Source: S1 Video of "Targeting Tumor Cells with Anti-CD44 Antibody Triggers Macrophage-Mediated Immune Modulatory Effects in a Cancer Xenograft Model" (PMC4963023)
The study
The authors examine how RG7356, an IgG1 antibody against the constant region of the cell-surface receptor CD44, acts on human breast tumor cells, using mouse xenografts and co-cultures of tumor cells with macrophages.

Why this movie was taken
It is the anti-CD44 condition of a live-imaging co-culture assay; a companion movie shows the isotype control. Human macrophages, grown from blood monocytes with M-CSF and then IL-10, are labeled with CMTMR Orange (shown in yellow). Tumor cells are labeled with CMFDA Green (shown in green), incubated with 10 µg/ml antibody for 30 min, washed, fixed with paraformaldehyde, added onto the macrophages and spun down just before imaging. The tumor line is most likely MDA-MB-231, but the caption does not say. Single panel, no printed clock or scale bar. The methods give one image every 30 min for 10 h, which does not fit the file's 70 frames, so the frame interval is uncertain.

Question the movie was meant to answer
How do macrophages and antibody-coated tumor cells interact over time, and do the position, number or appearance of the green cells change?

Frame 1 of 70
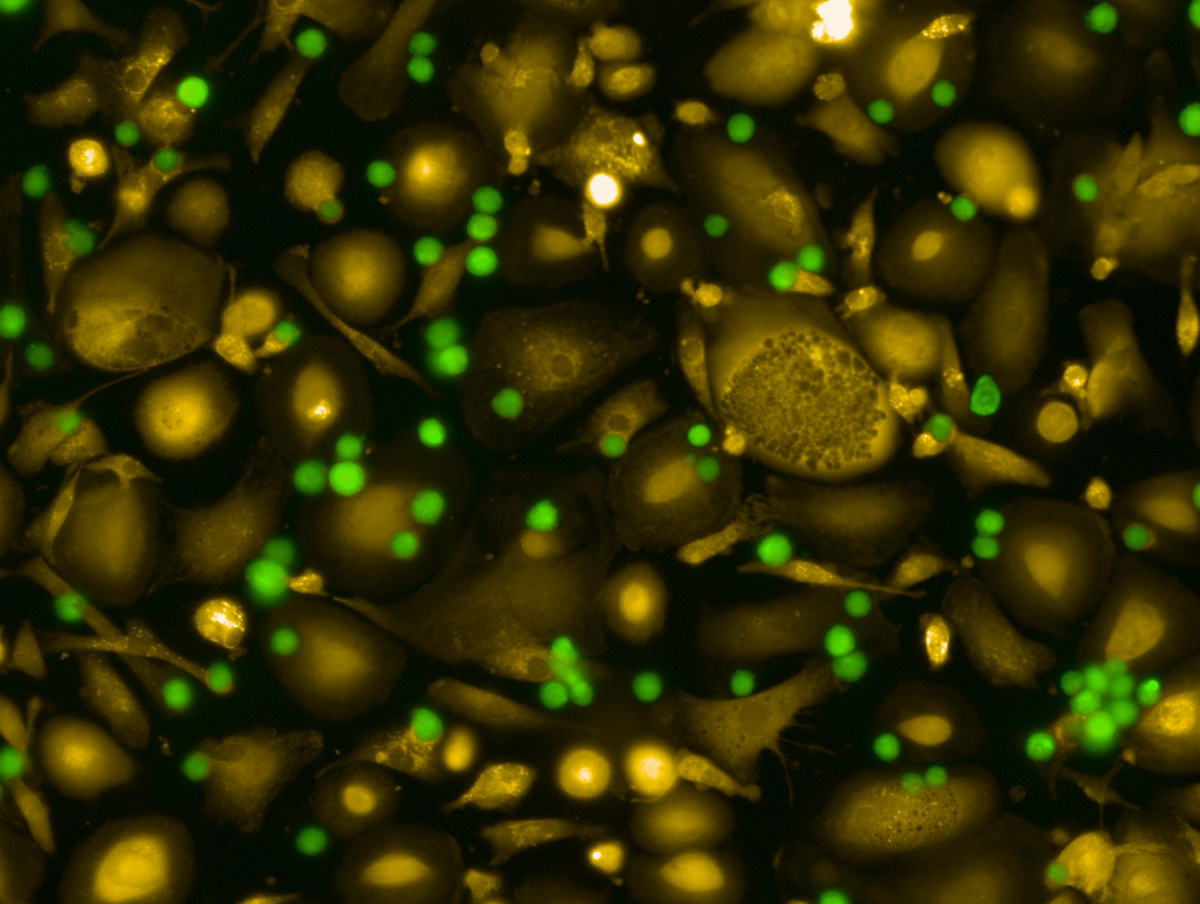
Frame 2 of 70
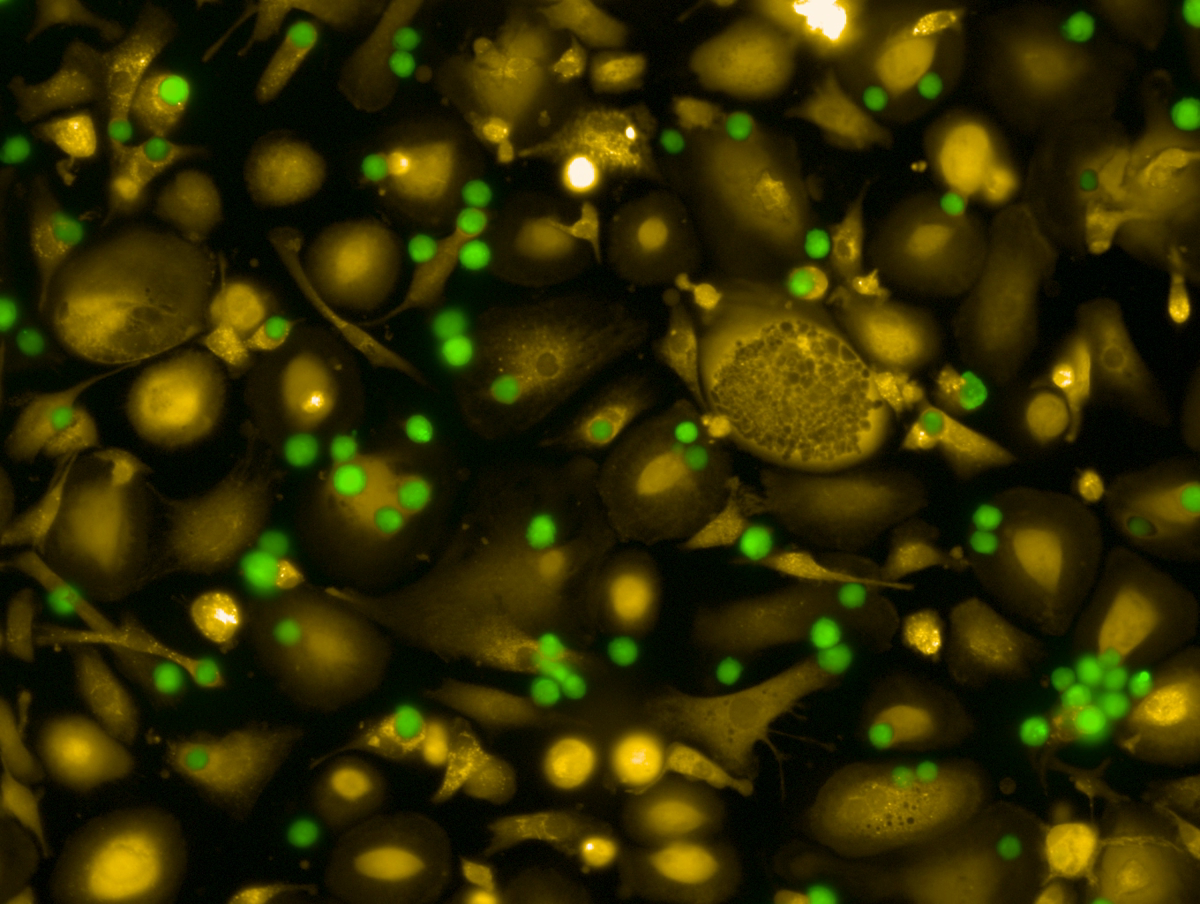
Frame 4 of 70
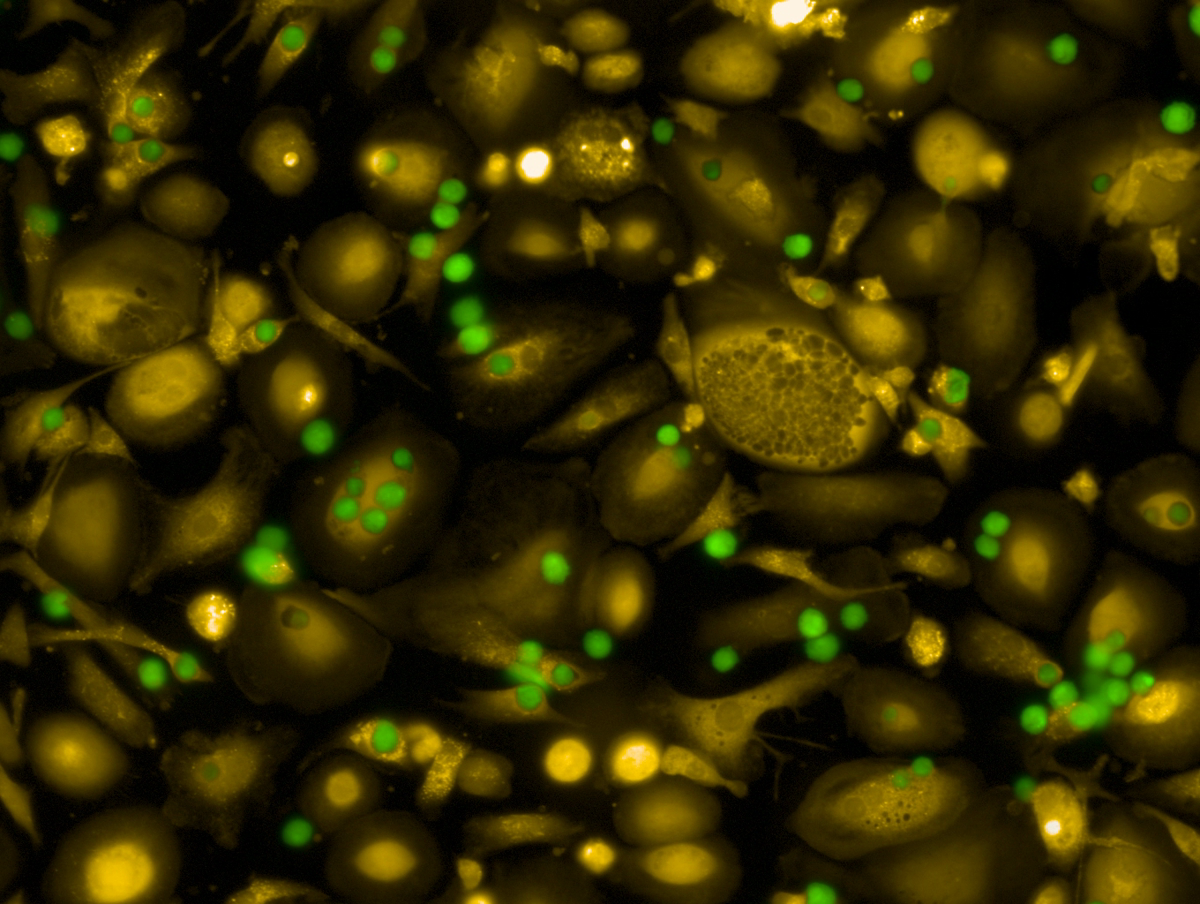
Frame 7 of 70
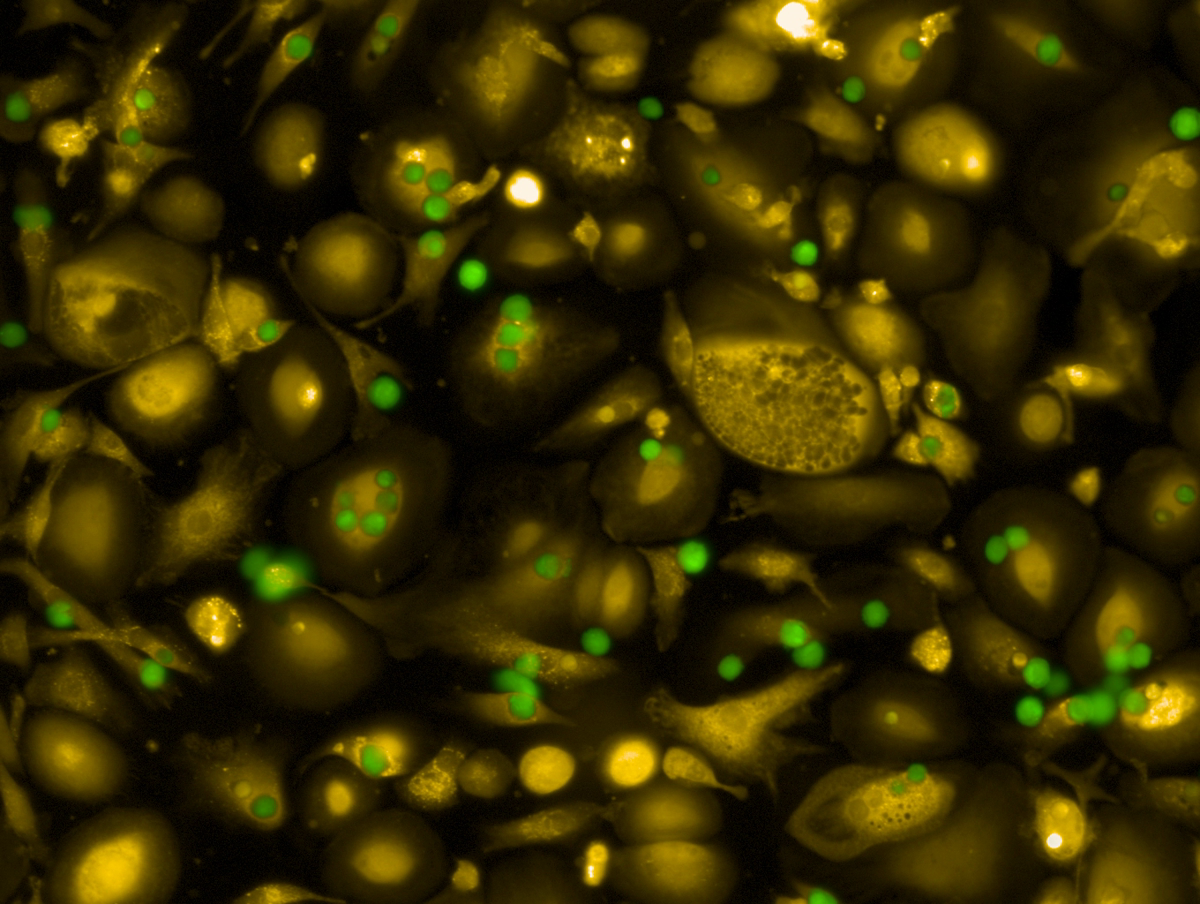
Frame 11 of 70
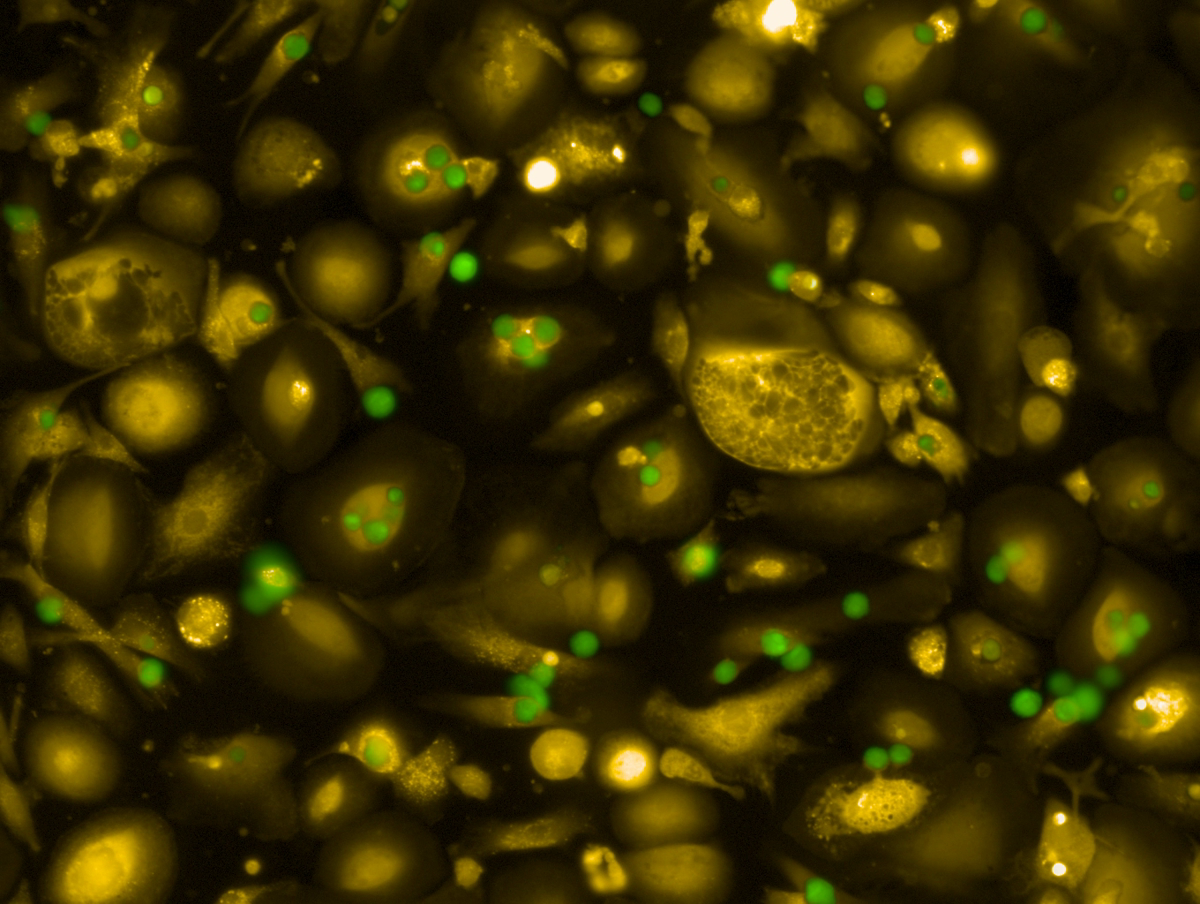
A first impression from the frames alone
One phagosome seems to run its whole course and break into granules while others in the field stall. A dim, rimmed target at frame 1 is gone at frame 2. A compact CMTMR-bright body is present by frames 4-6, lengthens at 7-8, becomes a row or arc of small granules at 8-12, and then disperses until the cell looks only finely granular by about frames 20-28. This resembles phagosome resolution, in which a spent phagolysosome fragments to regenerate lysosomes (established for other prey). Targets in neighboring macrophages stay recognizable to frame 70. Such a fast end point for a fixed tumor cell is unexpected. The granules could instead be existing lysosomes, with the target lost from view or detached.

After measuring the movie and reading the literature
Engulfed tumor cell shrinks, brightens and breaks up
In one macrophage an engulfed tumor cell very probably turned into a bright ball that broke into granules within about 16 frames; ten other engulfed cells in the two movies made the same ball, and three of those ten also dispersed into granules.

What cannot be tested comes first: there is no membrane marker, acid probe, stable target dye, z-stack or separate raw channel, so the mechanism is untested.

A small macrophage left of a larger cell that takes in three targets holds a dim, rimmed tumor cell at frame 1. The first reader saw it vanish at frame 2, a bright macrophage-dye body appear, and that body break into granules.

The second half is real. The body is round at frames 3-5, three times longer than wide by frame 8, and split into several pieces by frames 14-16. Its excess signal falls about four-fold from frame 7 to 16. Rising background exaggerates the late fade, but the shape changes come first.

The disappearance is probably a display effect. The movie shows roughly the brighter color at each pixel, so green under brighter yellow is hidden. At frame 2 a faint green patch remains, as green as the target was, and within a pixel of the frame 3 ball's position relative to the cell center. The patch is weak and narrower than the target, and a tracker missed it, so the link is inferred. Nor can the movie show that the granules contain target material.

The claim that this cell is exceptional fails. Among the ten top-ranked ending green tracks in each movie, six in the main movie and four in the control turn into the same yellow ball, most clearly at (601,413). The other ending tracks were not viewed. Of the 11 balls including the index cell, 4 dispersed into granules, 3 became lobed or a few pieces, and 4 stayed compact or rod-like as far as viewed; (601,413) is a bright rod to frame 70. Dispersal is therefore a minority outcome here. The index target also had a head start, being small and half as bright as the median at frame 1. A spindle-shaped macrophage took another route, breaking its target into green globules that faded by frame 28.

The best explanation for the index cell is normal phagolysosome maturation and resolution, about 70% likely, on shape alone. The nearest paper opened is the review PMC9813420, which describes such break-up; the likely primary source, PMC8241537, could not be opened. What is left as new is only the kind of prey and the dye filling. An unrelated bright body is the main rival.

The source paper reports engulfment and loss of green objects (Fig 5), not this sequence. It says the isotype control did not lead to phagocytosis, whereas its control movie shows at least four engulfed, converted targets.

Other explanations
For the index cell as a whole (the remainder of about 70%):
1. Target detached or lost from view, ball is an unrelated body (swallowed CMTMR-bright debris or existing lysosomes): about 20%. For: such debris floats in the field; the target is at the cell edge at frame 1; the neighbor already held a bright body that is not a green target and also dispersed. Against: green patch at the ball's later position, no free target seen nearby, conversions traced elsewhere.
2. Focus change, background or bleaching accounts for the granules and fade: about 10%. For: 5th percentile of R climbs from about 1 to 65. Against: lengthening and splitting precede the fade.
For single steps:
3. Overlay artefact explains the apparent loss of green at frame 2: about 85% for that step only. It does not explain the ball or its break-up, which are in the CMTMR signal.
4. Rupture or leak lets cytosolic CMTMR into the target (filling step): about 15%. For: at (919,325) the dark hole fills to about cytosol level at f54; at (566,661) center R goes 53 to 143 at f5-6 (tracker may have slipped). Against: bodies then exceed cytosol and shrink, and at (540,578) and (894,725) R rises gradually over many frames.

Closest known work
Nearest opened: PMC9813420 (passages), a review defining phagolysosome resolution as tubulovesicular events that dissolve the phagolysosome and reform lysosomes. Same: a spent compartment lengthens and breaks into vesicles. Left as new: only the case, i.e. fixed, antibody-coated human tumor cells in human IL-10 macrophages, with CMTMR filling before break-up; seen by shape in 4 targets and without membrane markers.
PMC8241537 (Lancaster 2021, 'Phagosome resolution regenerates lysosomes'): tried, not in the open collection; known by title through the review; probably the closest primary result, so its prey and timing were not compared.
PMC11581207 (opened, passages): C. elegans polar body, corpse membrane breakdown inside the phagolysosome. Same: an engulfed cell. Differs: species, prey, readout.
PMC4622648 (opened, passages): daratumumab, live imaging of macrophages engulfing several tumor cells in turn. Same: antibody-driven uptake. Differs: passages read do not follow targets to break-up.

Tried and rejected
G minus 0.8R as target dye in bright regions: rejected, because the overlay is close to a maximum and the color table whitens above R about 235. First body segmentation (single median background) gave unstable sizes, replaced in a check. Automatic tracks jumped to neighboring green cells, e.g. control (1151,125) and (974,43), and (804,288) after f12; those cases rest on pictures. The ranking in a check also returned false hits (passing bright macrophages), set aside by eye: 4 of 10 in main and 6 of 10 in control were not counted. No antibody-against-control rate was computed, because engulfed cells were not counted independently. Scripts in checks failed, gave nothing or stopped early and support nothing beyond a check's printed color ratios.

